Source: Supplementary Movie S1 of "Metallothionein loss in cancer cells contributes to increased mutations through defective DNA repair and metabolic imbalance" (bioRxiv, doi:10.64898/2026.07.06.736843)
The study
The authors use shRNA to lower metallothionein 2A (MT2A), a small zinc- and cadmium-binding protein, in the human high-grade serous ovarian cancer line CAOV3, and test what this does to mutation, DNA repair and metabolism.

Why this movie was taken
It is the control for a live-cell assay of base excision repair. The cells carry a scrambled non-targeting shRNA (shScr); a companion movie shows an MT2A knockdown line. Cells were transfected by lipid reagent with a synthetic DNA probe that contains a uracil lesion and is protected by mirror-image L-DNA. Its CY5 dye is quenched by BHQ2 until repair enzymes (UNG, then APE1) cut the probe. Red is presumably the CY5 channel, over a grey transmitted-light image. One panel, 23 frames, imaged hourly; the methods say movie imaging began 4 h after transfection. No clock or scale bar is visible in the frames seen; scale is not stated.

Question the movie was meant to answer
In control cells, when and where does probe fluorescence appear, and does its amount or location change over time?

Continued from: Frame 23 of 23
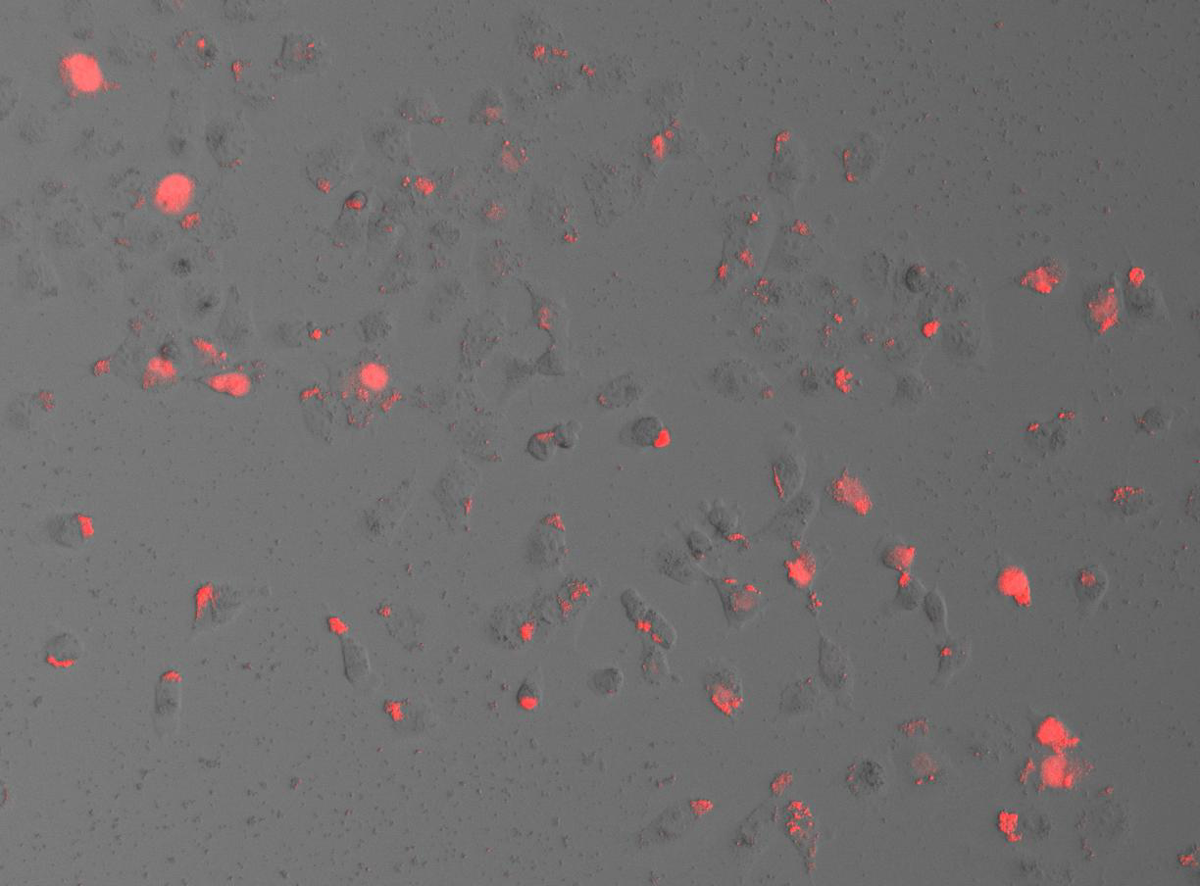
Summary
These control CAOV3 cells must take up the probe and let it escape from vesicles before UNG and APE1 can cut it and free CY5 from BHQ2. At about 4 h after transfection, almost no cell had detectable signal. Two cells held broad, nucleus-sized patches by 6 h and four by 7 h, while others carried only puncta; three of those four patches had declined by 13 h. From about 13 to 19 h, more cells gained broad signal abruptly and out of step, and marginal clumps became common. Displayed CY5 over the field climbed through most of the movie, about threefold from 16 to 26 h while cell-covered area grew only about 40%, with the largest gain in the last hour. From about 20 h, rounding, division and re-spreading reshaped the signal: one bright cell nearly doubled on rounding, then gave two daughters that shared it almost evenly and dimmed. Other cells brightened steadily for hours, and new cells were still switching on at 23, 25 and 26 h. Intensity in each cell therefore reflects delivery, cleavage, loss, division and shape together. Enzyme activity is probably not the only limit, since many cells kept clumps beside dark interiors to the end.

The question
Partly answered. Signal is nearly absent at 4 h (frame 1), first becomes broad in two cells at about 6 h and four at 7 h (frames 3 and 4), and is far more widespread by 16–26 h (frames 13, 16, 20 and 23). It takes two forms: clumps at cell margins in most labelled cells, and broad central or whole-cell signal in a minority. Individual cells move from puncta to broad signal, and some later fade. Central patches fit nuclear cleavage, and similar L-DNA-capped beacons collect in HeLa nuclei (PMC12379181), but no nuclear or endosomal marker confirms this here. Repair rate cannot be separated from delivery without an uncleavable or always-on probe. The MT2A knockdown movie shows the same two forms and a similar rise, but with one field each and unknown display scaling it supports no conclusion about MT2A.

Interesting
1. Many cells switch to broad signal within about an hour, out of step (frames 11, 15 and 20), while others brighten over several hours (frames 20 to 23). Sudden vesicle escape could set the abrupt timing, but delivered APE1 beacons also activate unevenly and in bursts in HeLa cells (PMC12379181), so enzyme activity may contribute. I am moderately confident of the pattern, less of the cause. Galectin-9 reporters for endosome damage, with a co-delivered always-on dye, would test it.

2. Division split one cell's diffuse probe about 52 to 48, whereas clumps often went mainly to one daughter (frames 18, 21 and 22), and mitosis did not visibly expose clumped probe. Rounding alone nearly doubled one cell's apparent signal, so sister or rounded cells may differ in signal without differing in repair. Confidence is moderate, since hourly imaging makes lineages uncertain and the even split rests on one clear case. Faster imaging with H2B and membrane markers would help.

3. Clumps gather at one side of many cells, in some at the trailing end (frames 13 and 16), while the many particles that settle between cells stay mostly dark. Motile cells may sweep up quenched complexes that light up only once cell-associated. Confidence is low to moderate, since it is unproven that the particles carry probe. A membrane-impermeant quencher would separate surface from internal probe, and actomyosin inhibition would test the transport.

